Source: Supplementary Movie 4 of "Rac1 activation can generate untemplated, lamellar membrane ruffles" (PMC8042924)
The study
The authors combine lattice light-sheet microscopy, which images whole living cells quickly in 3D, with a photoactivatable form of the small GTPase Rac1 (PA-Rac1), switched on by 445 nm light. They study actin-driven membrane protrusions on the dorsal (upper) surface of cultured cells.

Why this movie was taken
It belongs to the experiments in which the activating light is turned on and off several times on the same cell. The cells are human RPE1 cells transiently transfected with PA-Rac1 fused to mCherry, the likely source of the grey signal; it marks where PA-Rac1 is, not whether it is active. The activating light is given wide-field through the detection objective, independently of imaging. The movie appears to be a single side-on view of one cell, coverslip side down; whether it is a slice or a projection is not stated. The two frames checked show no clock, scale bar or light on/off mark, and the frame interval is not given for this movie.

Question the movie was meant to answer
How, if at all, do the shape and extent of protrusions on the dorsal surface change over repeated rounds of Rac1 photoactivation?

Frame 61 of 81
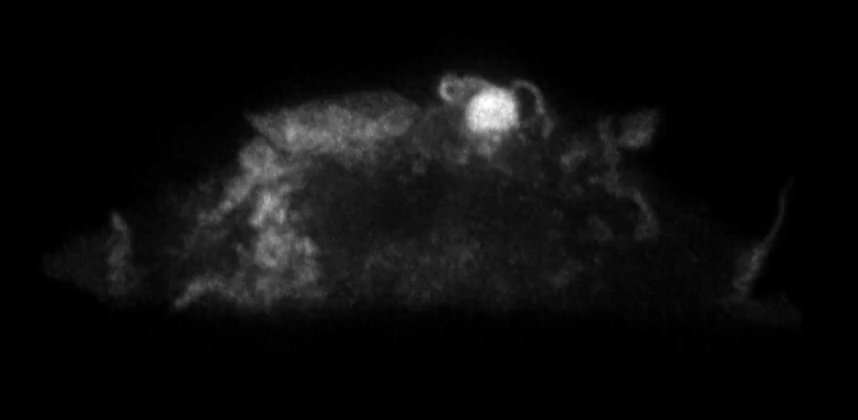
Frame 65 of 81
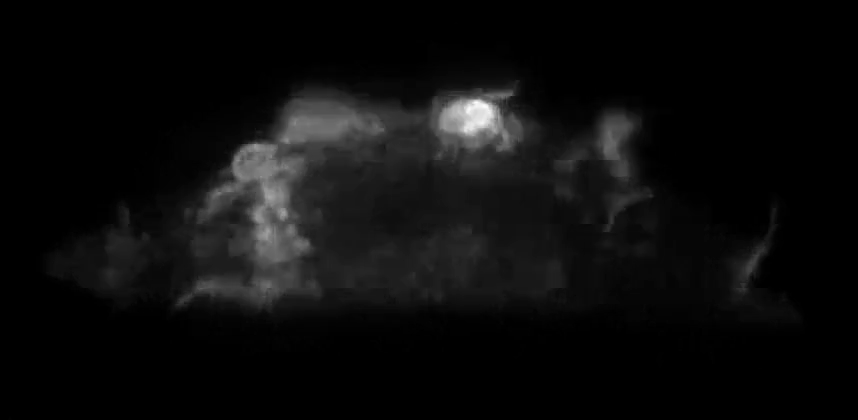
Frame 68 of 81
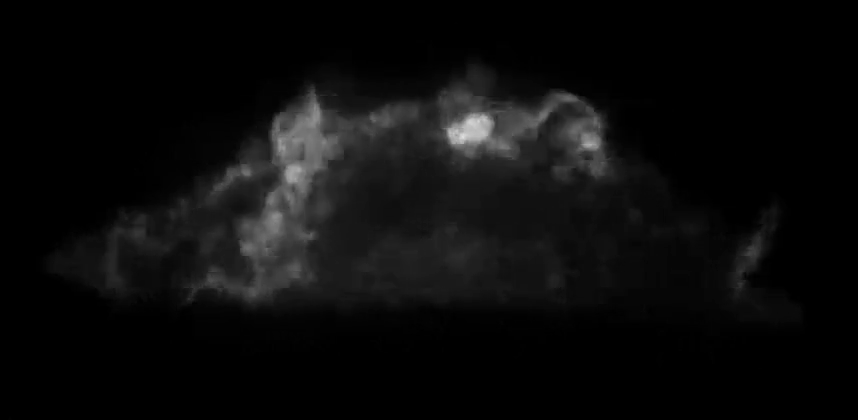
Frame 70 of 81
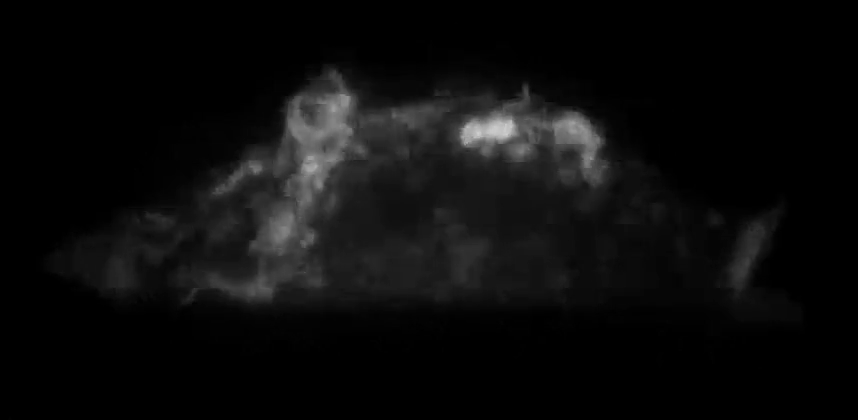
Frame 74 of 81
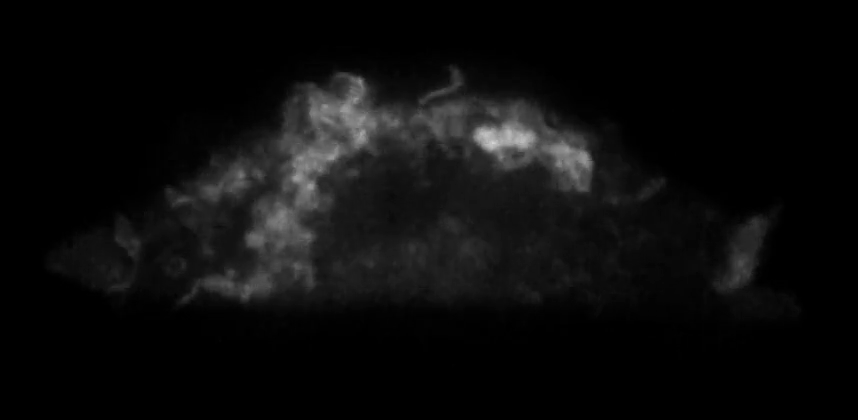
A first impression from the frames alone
New sheets are rooted on the packed ball, which shrinks as they extend. Seen: at 61-62 a ring and a thin arch flank the ball. After a low flap at 65, an arch reaches outward from the ball at 67, and at 68 a sheet stretches toward and over the knob while the ball is visibly smaller. It does not regain its earlier size. Inference: the ball may act as a local membrane store that is paid out when protrusion resumes, so an earlier response would set where the next one starts, a structural memory. Contact of the sheets with the ball could be overlap along the line of sight.

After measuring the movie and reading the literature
Crumpled cell-surface ball reopens when Rac1 restarts
In one cell, after the activating light comes back on, a bright ball of crumpled membrane loosens into sheets and shrinks to a small remnant, which the authors already describe as "unfurling" from the same recording.

What could not be tested comes first. Whether membrane moves from the ball into the sheets needs 3D data or a converted label, and neither is available. The rough 2D signal balance I could run speaks against a simple transfer.

Rac1 drives the actin that pushes up membrane sheets. In this one cell it was switched on and off by light, and in a dark spell a tall dorsal ruffle crumpled into a bright ball. The first reader noted that new sheets later stand around this ball and that it shrinks as they extend.

That observation holds for this single ball. A ring and arch flank it at 61-63, a flap follows, an arch reaches outward at 67 and a sheet covers the far knob at 68. Ball area falls from 1807 px at frame 61 to 934 at 69 and stays near 895 at the end. Compression sharpens frame 61 but does not explain the shrinkage; nuclear level is steady and another clump dims 19% while the ball loses half its signal. Shrinkage and flaps had begun by 57-59.

Contact is not just overlap. Movie 6, apparently a top view of the same ball, shows arms touching it and the ball breaking into lobes with a remnant left. Movie 5 labels place the crumpling in a light-off period. These are more views of one event, not repeats: none of 5 movies opened gives an independent case.

The membrane-store reading is only partly supported. Ball loss (166) and nearby gain (124) look balanced in the main movie, but two thirds of the gain is at the knob, which brightened before any visible bridge. In Movie 6 the knob arrives separately and joins at 165-166, early ball loss has no matching gain, and later gain exceeds the loss. Some arms first appear beside the ball. In Movie 5's top view all measured bright regions shrink together, so that view does not confirm a ball-specific loss. Memory as a rule cannot be claimed from one event.

The source paper already reports this. Its text says the compact folds unfurl on re-activation; Fig. 2A-D shows this ball, with arrows on its sheets, and Movies 5 and 6 are devoted to it. The Discussion proposes that architecture outlasts the light and lets protrusion restart. Figs 4 and 6 add no reopening ball. Membrane reservoirs feeding ruffles are known in another form.

Conclusion: a real event and the authors' own result; low interest as a discovery.

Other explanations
1. Sheets arise from crest beside the ball and only overlap it. For: detached arcs at Movie 6 124 and 140; separate knob. Against: other arms contact the ball in a second view. About 0.15 as sole cause, likely for part of the material. Test needed: full 3D stack, not available.
2. The ball loses label (dispersal, internalisation) while sheets are new growth. For: Movie 6 ball signal falls 4072 to 2439 (frames 124-148) with almost no non-ball gain (2553 to 2692); PA-Rac1 label is not a measure of membrane area. Against: the ball visibly opens into lobes. About 0.2. Test needed: photoconversion, not available.
3. Ball lost equals sheet gained. Main movie 61-68: ball -166, rest of crest +124, total 623 to 582. Against: +84 of that gain is in the knob region, which rose 38 to 163 by frame 67 before any visible bridge; in Movie 6 the total in the left area rises to about 8084 at 178, more than the ball could give. Not supported.
4. General dimming or display change. Main movie: not enough (other clump -19%, ball -51%, nucleus steady). Movie 5 top view counts against a ball-specific loss: between frames 35 and 38 the bright area (above 190) falls in all three regions, ball 786 to 413, left clump spot 995 to 308, upper-edge clump 152 to 4, so that movie does not independently confirm specific shrinkage. About 0.05 as sole explanation.

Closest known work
Nearest: PMC8042924 (opened, the source): same ball, same event, same reading as unfurling and re-initiation on pre-formed ruffles. Left as new: only a size curve, a remnant, a failed signal balance and the knob joining from elsewhere, all n = 1.
PMC11006906 (opened, passages): Salmonella ruffles draw on membrane reservoirs; shares the idea of stored membrane feeding ruffles, but those are RAB10-dependent tubular compartments, not collapsed ruffles.
Abstracts only: PMC4029798 (reversible PA-Rac1 lamellipodia, no ball); PMC4289068 and PMC5481797 (recurrent circular dorsal ruffles as active or bistable actin waves); PMC7156592 (surface reservoirs as one model of membrane supply in Dictyostelium).

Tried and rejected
Codec as cause: affects sharpness at 61, not the 61-69 shrinkage. Fluorescence balance as proof of pay-out: failed on knob timing and in Movie 6. Second compact clump in Movie 5 as a within-cell repeat: its bright area falls 697 to 0 between frames 29 and 43, but all three regions fall together at 35-38 and the left box includes the perinuclear clump, so not counted. Other movies, sampled frames only: Movie 3 shows ruffles fading after light-off without an opening ball; Movie 8 (PMA) has a compact bright spot, identity unknown, present from about frame 80 to near the end without opening; Movie 10 shows folding ruffles and no such ball. One script failed on array shape and was rerun.

